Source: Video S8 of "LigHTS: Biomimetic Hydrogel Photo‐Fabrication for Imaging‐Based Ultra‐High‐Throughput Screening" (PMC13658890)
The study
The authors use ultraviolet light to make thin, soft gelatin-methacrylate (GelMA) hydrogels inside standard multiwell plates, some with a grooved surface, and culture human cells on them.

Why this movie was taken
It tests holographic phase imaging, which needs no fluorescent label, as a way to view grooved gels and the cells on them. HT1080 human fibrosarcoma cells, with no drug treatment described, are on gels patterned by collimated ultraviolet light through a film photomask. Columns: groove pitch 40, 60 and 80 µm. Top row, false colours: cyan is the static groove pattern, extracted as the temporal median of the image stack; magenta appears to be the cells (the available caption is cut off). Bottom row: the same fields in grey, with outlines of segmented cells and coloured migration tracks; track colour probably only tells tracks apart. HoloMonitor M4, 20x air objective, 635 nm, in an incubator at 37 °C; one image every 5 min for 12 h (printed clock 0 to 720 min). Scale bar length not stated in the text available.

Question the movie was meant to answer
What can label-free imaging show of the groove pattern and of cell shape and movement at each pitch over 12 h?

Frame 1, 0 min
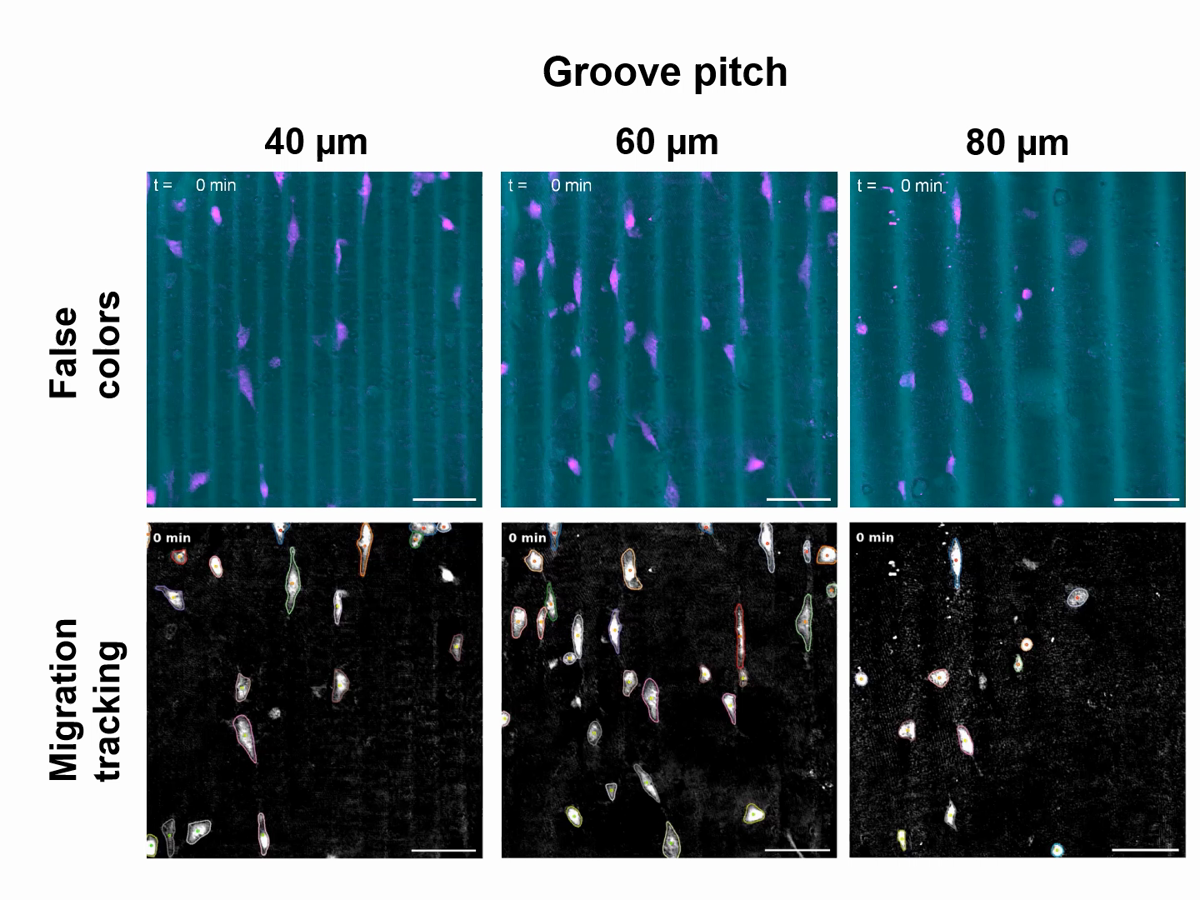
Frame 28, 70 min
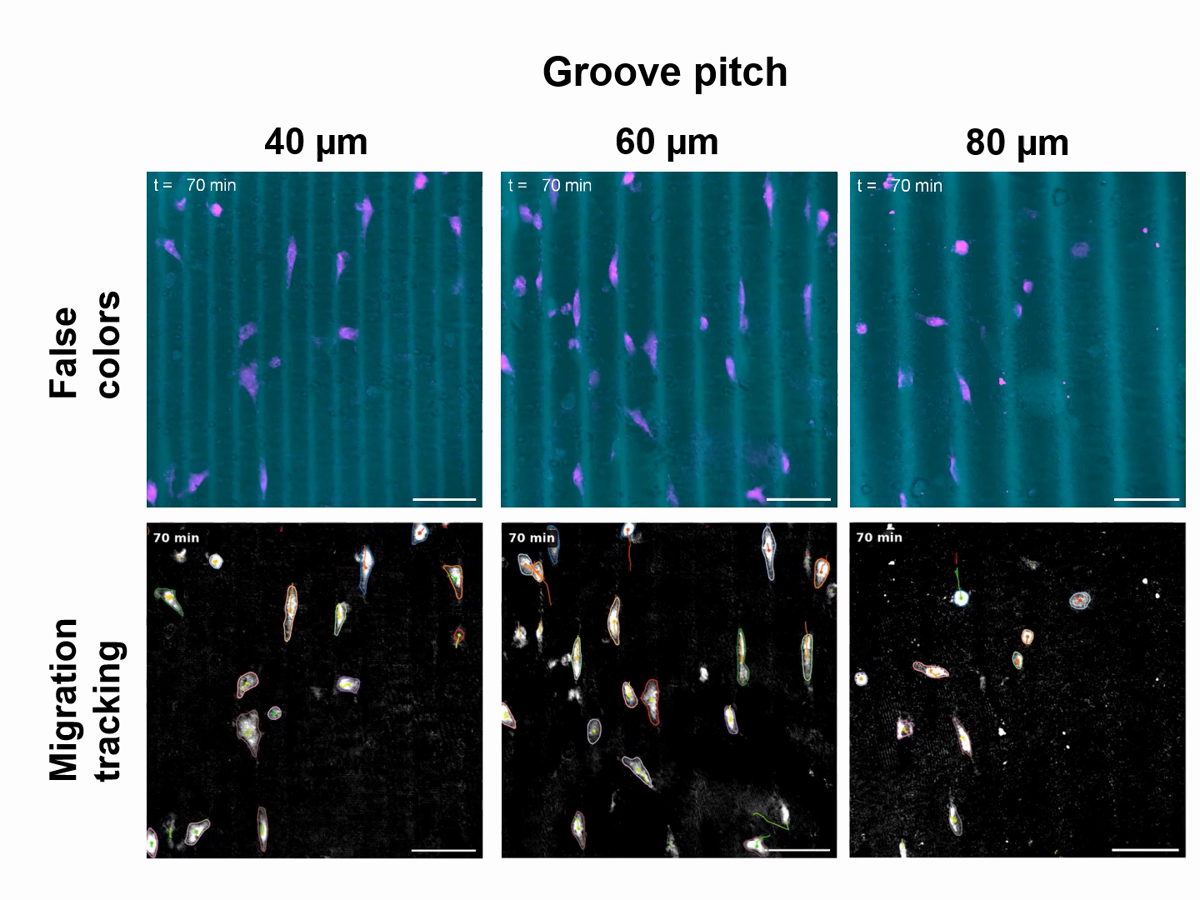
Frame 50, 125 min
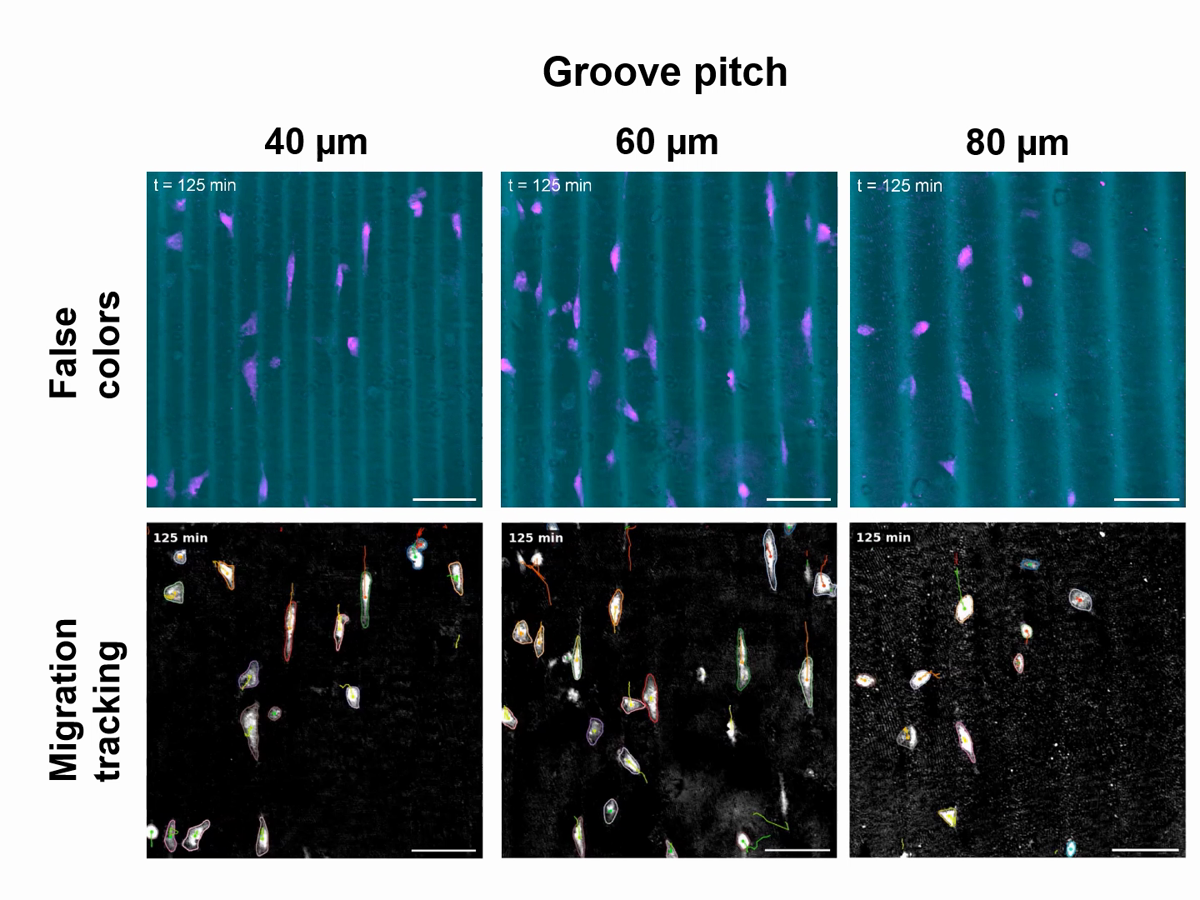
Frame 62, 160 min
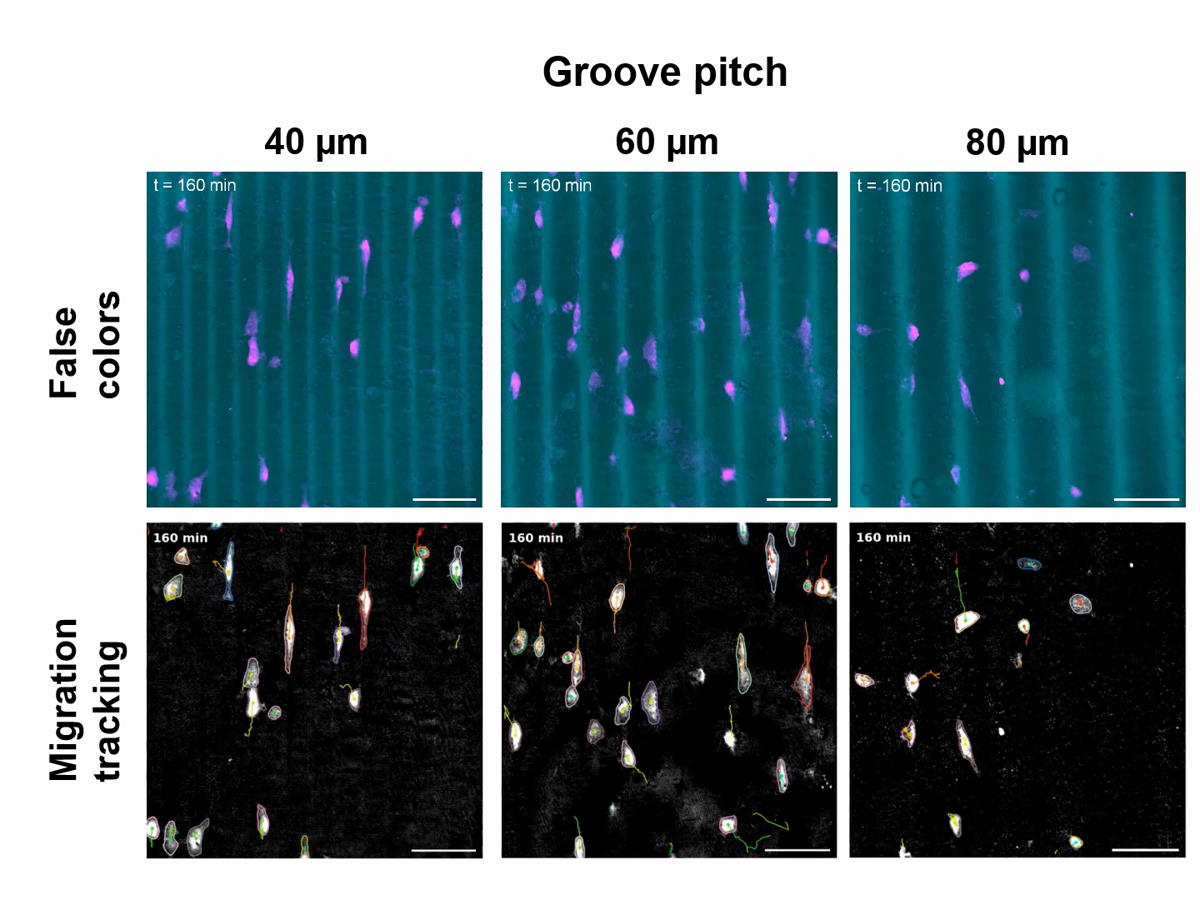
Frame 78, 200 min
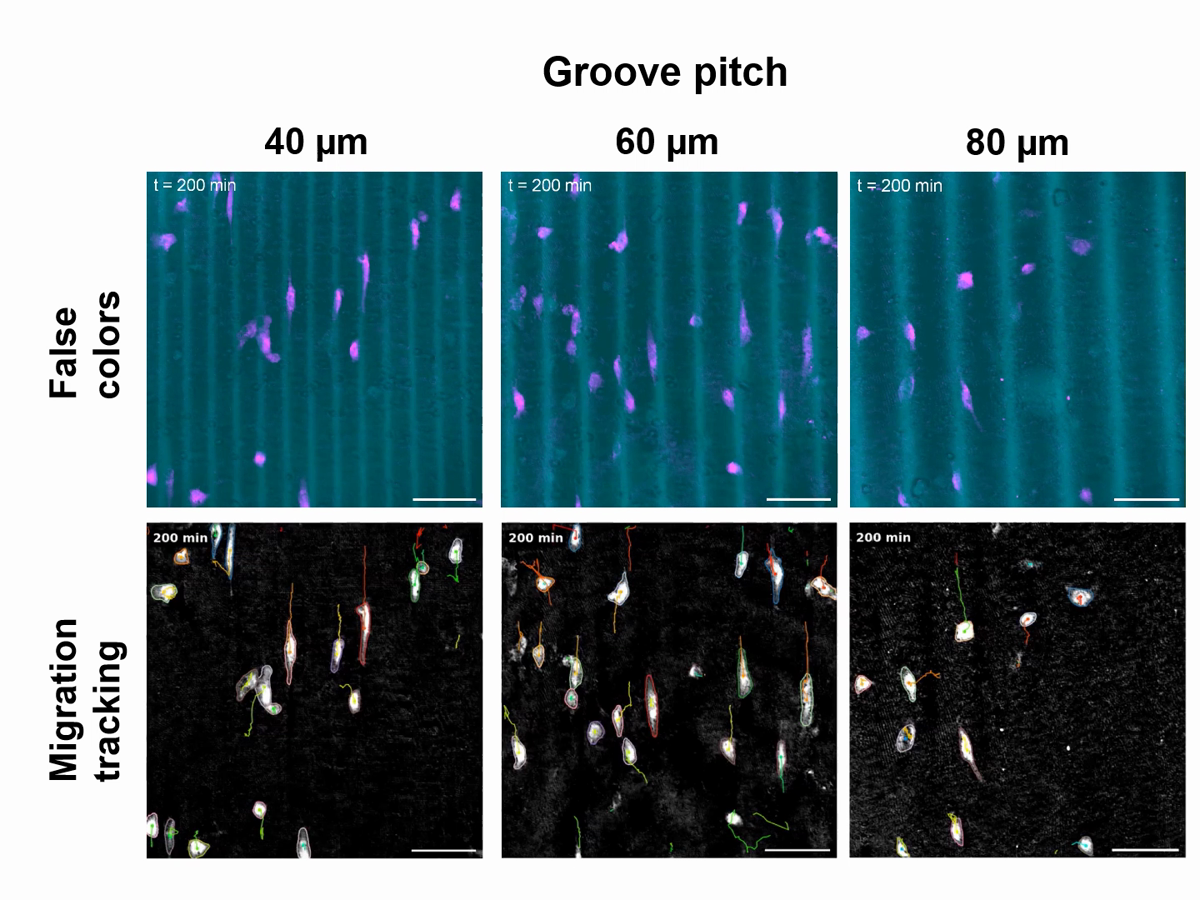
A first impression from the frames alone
A small, stationary object is quiet for over 5 h, rounds, then polarises and travels along the groove. Seen: a small ragged phase-dense object, mostly not outlined, holds nearly the same place from 0 to about 305 min. By about 345 min it is a smooth outlined body. From about 475-490 min it becomes tapered and drifts down its groove for the rest of the movie, roughly two pitches in total, and its track is mostly axial. The notes do not mention it. Inference: it could be a weakly attached cell that finally engages the gel, a quiescent or stressed cell that recovers, or a motile cell fragment. If it is a cell, guidance acts soon after it becomes motile. A small unsegmented object would usually be dismissed as debris, and segmentation-based motility statistics would miss it until it moves.

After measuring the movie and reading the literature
A paused cell, probably half-erased by background subtraction
One small cell in this film stays put for about 7.7 hours and then crawls along its groove; its small, ragged look while still is probably produced by the authors' background subtraction, which would remove anything that sits in one place for most of the film, but the unprocessed images needed to prove this are not available.

The first reader saw a small ragged object that stayed quiet for five hours, rounded, then polarised and travelled down its groove. The stop-then-go movement is real for this one object. The smallness and "rounding" are probably products of processing, but that is not proved: the unsubtracted stack is unavailable and not every test agreed.

Tracked in the false-colour row, it is one continuous object. From 0 to 464 min it makes no net progress along the groove, while its visible part shifts 21 µm sideways over one bright band. It then moves 116 µm along the band in 193 min and slows.

At the start it is already a compact, outlined cell. Later part of it goes missing. The remainder is a D, a ring, then a crescent facing the other way, with the gap over the band. Its summed signal is 9,300 during most of the stay and 21,000 after it leaves, with the main rise taking about 21 minutes. A static bright patch remains at the old site, stronger than at any of 232 ridge positions, though 42 such patches exist across the fields.

The supplement states that the temporal median is subtracted from every frame before segmentation and tracking (Note S16). A cell staying for 65% of the film should enter that median and erase itself. A fixed cell shape with self-subtraction gives the observed sequence of shapes, with error 0.23.

Three results weaken this. The visible body covers no pixel for more than 48% of the film, though erased parts cannot be counted. A body of free size and brightness with no subtraction fits better, 0.13, at the cost of more free parameters and no rings. And no negative hole could be detected. A cell that is truly thin until it polarises therefore remains possible, at about one in eight.

Debris, replacement by a second cell, or a fragment are unlikely. Why the cell paused is untested; late attachment is not favoured, as the comparable assay was seeded 48 h before. S7 contains many still cells and one pause-then-go case I trust by eye. Guided movement with pauses is already described for Schwann cells on grooves.

What remains is a caution drawn from one cell: in median-subtracted films a resting cell may be under-segmented. I did not measure any effect on the authors' motility statistics.

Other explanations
1. A cell that really is small or thin while paused, then gains height and signal on polarising: about 12%. For: the free-size fit is better (0.13). Against: ring and crescent shapes tied to the band, static patch, documented subtraction.
2. Debris replaced by an arriving cell at 310-345 min: about 2%. Against: continuous path, no second body.
3. Motile fragment: about 4%. For: smallish. Against: 186 px (about 460 µm² by residual threshold), phase signal saturated after release. No nuclear dye.
4. Optical effect of the ridge itself: about 3%. Against: other cells stay bright on bands.
5. Reason for the pause, separate question: late attachment (about 10%; the comparable confocal assay was seeded 48 h earlier, a check, but S8 timing is not separately stated), stress, quiescence or ordinary pausing cannot be separated. No daughter cell is seen.

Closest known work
PMC13658890 (source, passages and two supplement pages opened): states the subtraction; not the consequence for a resting cell.
PMC3176770 (passages opened): nearest biology. Schwann cells on 30/60 µm grooved PDMS move parallel to the grooves, are transiently stationary, and move fastest with a single extension. Same: guidance, pausing, movement with asymmetry. Differs: cell type, rigid PDMS, phase contrast.
Search abstracts only: PMC10110959 (dendritic cells switch slow and fast modes), PMC6627020 (HT1080 in confining pores), PMC9203807 (HoloMonitor, HeLa on a monolayer).
Left as new: only this single example of a processing effect, which is general knowledge in image analysis; searches gave no paper stating it for phase imaging.

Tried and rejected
Negative-hole test: no deficit, uninformative because the floor is near zero. Direct occupancy: 0.48 at most, below the needed 0.5. Earlier comparison of 0.23 against 0.59 used an unfair fixed-mass rival; the free rival reaches 0.13, so I no longer use it as proof. Three other cap sizes fitted worse, 0.36-0.49. Patch survey: the object's own patch shows rim-bright, core-dark in only 0.15 of frames, and the 80 µm example was not supported. First static-cyan estimate was contaminated by colour leakage; redone. First S7 tracker kept 40 tracks and was replaced; no rate is claimed.

